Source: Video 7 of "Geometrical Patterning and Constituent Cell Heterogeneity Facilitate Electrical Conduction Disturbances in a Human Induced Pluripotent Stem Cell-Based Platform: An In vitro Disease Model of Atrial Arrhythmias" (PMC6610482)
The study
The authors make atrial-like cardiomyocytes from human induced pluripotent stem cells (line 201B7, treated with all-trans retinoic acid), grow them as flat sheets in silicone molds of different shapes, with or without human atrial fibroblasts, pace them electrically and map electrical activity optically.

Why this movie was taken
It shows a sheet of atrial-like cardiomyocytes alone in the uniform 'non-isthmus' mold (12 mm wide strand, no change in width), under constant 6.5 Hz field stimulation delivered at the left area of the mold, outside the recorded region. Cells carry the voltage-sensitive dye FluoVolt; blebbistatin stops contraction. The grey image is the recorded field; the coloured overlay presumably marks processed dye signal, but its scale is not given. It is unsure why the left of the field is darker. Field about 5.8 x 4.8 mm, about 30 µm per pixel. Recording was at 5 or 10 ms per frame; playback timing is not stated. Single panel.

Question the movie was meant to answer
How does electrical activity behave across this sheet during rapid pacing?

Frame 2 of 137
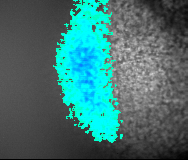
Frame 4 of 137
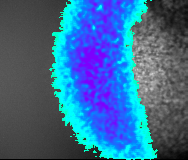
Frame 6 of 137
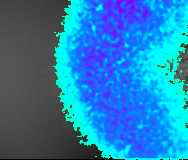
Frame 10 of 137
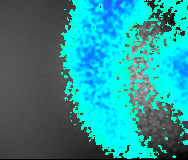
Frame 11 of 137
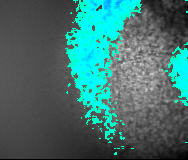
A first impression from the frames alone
Spatially discordant alternans in atrial-like tissue of uniform width. Seen: in beats 1 and 3 a mid-sheet strip recovers first (frames 10-11, 41-42) while the upper stimulus-side band outlasts it. In beat 2 the order flips: the stimulus side clears first and mid-sheet last (frames 26-29). The same cells swap rank, so fixed dye signal or a fixed regional difference in duration cannot explain it alone. Established: one-to-one pacing can hide alternation of action potential duration, and out-of-phase regions create steep recovery gradients. Inference: the background compares mold shapes, yet this sheet shows a dynamic, beat-dependent heterogeneity with no change in width.

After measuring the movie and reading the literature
Out-of-step beat zones drift toward pacing side
In one flat sheet of human atrial-like heart cells paced at one steady fast rate, neighbouring zones alternate long and short beats in opposite order, and over nine beats the borders between those zones creep back toward the pacing side.

This rests on one sheet and one processed recording of nine beats. No raw traces, second fast-paced uniform sheet or opposite-side pacing is available, so replication and cause are untested.

The sheet conducts every stimulus, as its authors say, yet its beats are not uniform. Mid-sheet cells have long action potentials on even beats and short ones on odd beats in nine of nine beats, a swing of about 45 ms. Cells nearer the stimulus, in the upper and middle band, begin with the opposite order, with a swing of only 10-20 ms. The first reader's statement is correct. The opposite order survives measuring each beat at 30% or 50% of its own peak, or by peak height or area.

The full movie adds that the border moves. It retreats toward the pacing side in five of five steps by area and six of six by three other measures, about 0.1 mm per beat, until the left zone joins the order of the middle. A second border at the right edge, at mid-height only, moves the same way, and the right edge reverses its order. Not every measure agrees: at 70% duration the left border does not clearly drift, and at 50% the right border almost stops in the last three comparisons.

The timing fits a known mechanism. Waves cross the middle at 5-6 cm/s on odd beats and about 9 cm/s on even beats. Cells upstream get slightly more time before even beats, cells downstream 14-22 ms less. That can invert the even-beat advantage without any change in width. The mechanism is inferred. Duration does not follow one rest-interval curve across sites, and calcium, a small incoming timing alternation or settling after a rate change remain possible.

A simulation with the paper's filter and frame rate created no reversals from uniform alternation, and a fixed border did not drift. A narrow-isthmus sheet matched to 5 Hz alternated slightly, in one order only.

The paper treats alternans here as a cellular effect. Figure 6H nonetheless plots the right-edge reversal; the text searched does not mention it. The supplementary images were not opened.

Nodal lines moving toward the pacing site were shown in rat monolayers under deliberately oscillating pacing; a canine study saw none travel at constant rate but cites transient drift in rabbit hearts. What is left as new is the human atrial-like tissue and measured drift at nominally constant pacing. Deciding tests: raw traces, repeat sheets, long recordings after each rate step, opposite-side pacing and calcium imaging.

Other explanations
1. Filter, threshold or sampling artefact (about 4%). In simulation, no-alternans input gave at most 0.4 frame and concordant inputs never changed sign; a static node stayed put; only a moving input gave moving nodes. Not modelled: spatial blur, the dim left edge.
2. Fixed regional difference in duration or dye (under 5% as sole cause): cannot swap rank between beats or move. It may shape the borders; the right node is confined to mid-height, and sites do not share one restitution curve.
3. Small alternation of the interval entering the field, forcing a phase reset (about 20%). Left-edge intervals alternate by about 6 ms, and cycle-length oscillation is known to drive nodes toward the pacing site (PMC3390356). It could itself come from unseen upstream conduction alternans; not separable here.
4. Calcium-driven alternans: compatible, untested.
5. A settling transient after a rate step (about 35% as the reason for drift, compatible with the best explanation): time since the rate change is not given. The near-stop of the right node at 50% over beats 6-8 and the lasting reversed order in Fig 6H (inferred beat alignment) both fit settling.

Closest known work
Nearest opened: PMC3390356 (Weinberg & Tung 2012): neonatal rat monolayers, cable model and guinea pig hearts; nodal lines move toward the pacing site over successive beats. Same direction and beat-by-beat motion. Differs: driven by imposed cycle-length oscillation, ended concordant, and in monolayers seen for calcium, not voltage.
PMC3630331 (opened; Gizzi 2013): canine ventricle, multiple nodal lines; no travelling nodes at constant cycle length; it cites rabbit studies in which nodal lines drifted to a boundary and vanished, so transient drift is already known in other tissue.
PMC5655020 (opened): rabbit hearts, several nodes; no drift in passages read.
PMC4829862 (opened): rat monolayers, closed islands of opposite phase.
PMC10798559 (opened; iPSC atrial cocultures): no mention of alternans.
Not opened: de Diego 2008 ('Spatially discordant alternans in cardiomyocyte monolayers', title seen), cited by the source only for alternans shape; PMC1751420 (Hayashi 2007, unavailable); PMC11666346 (abstract; alternans in human iPSC cardiomyocytes).
Left as new: the cell type (human iPSC atrial-like) and measured drift of voltage nodes during nominally constant pacing, in one sheet.

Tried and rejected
Repeated frames: near-duplicates are blank gaps between beats (16, 46-47, 76-77, 107-108); the grey background is a still image, so only the overlay carries time information. Colour saturation: 0.7% of coloured pixels. Absolute threshold as cause: rejected with fractional thresholds, peak and area, although 70% duration does not show left-node drift. Filter and sampling: rejected by simulation. End-of-record drift correction: unlikely, since Fig 6H shows the reversal mid-record. One restitution curve for the whole sheet: came out against (pooled r -0.16). A clean 180-degree phase jump at the border: not found, 80-135 degrees. Searches for discordant alternans in human iPSC atrial cells: no match.

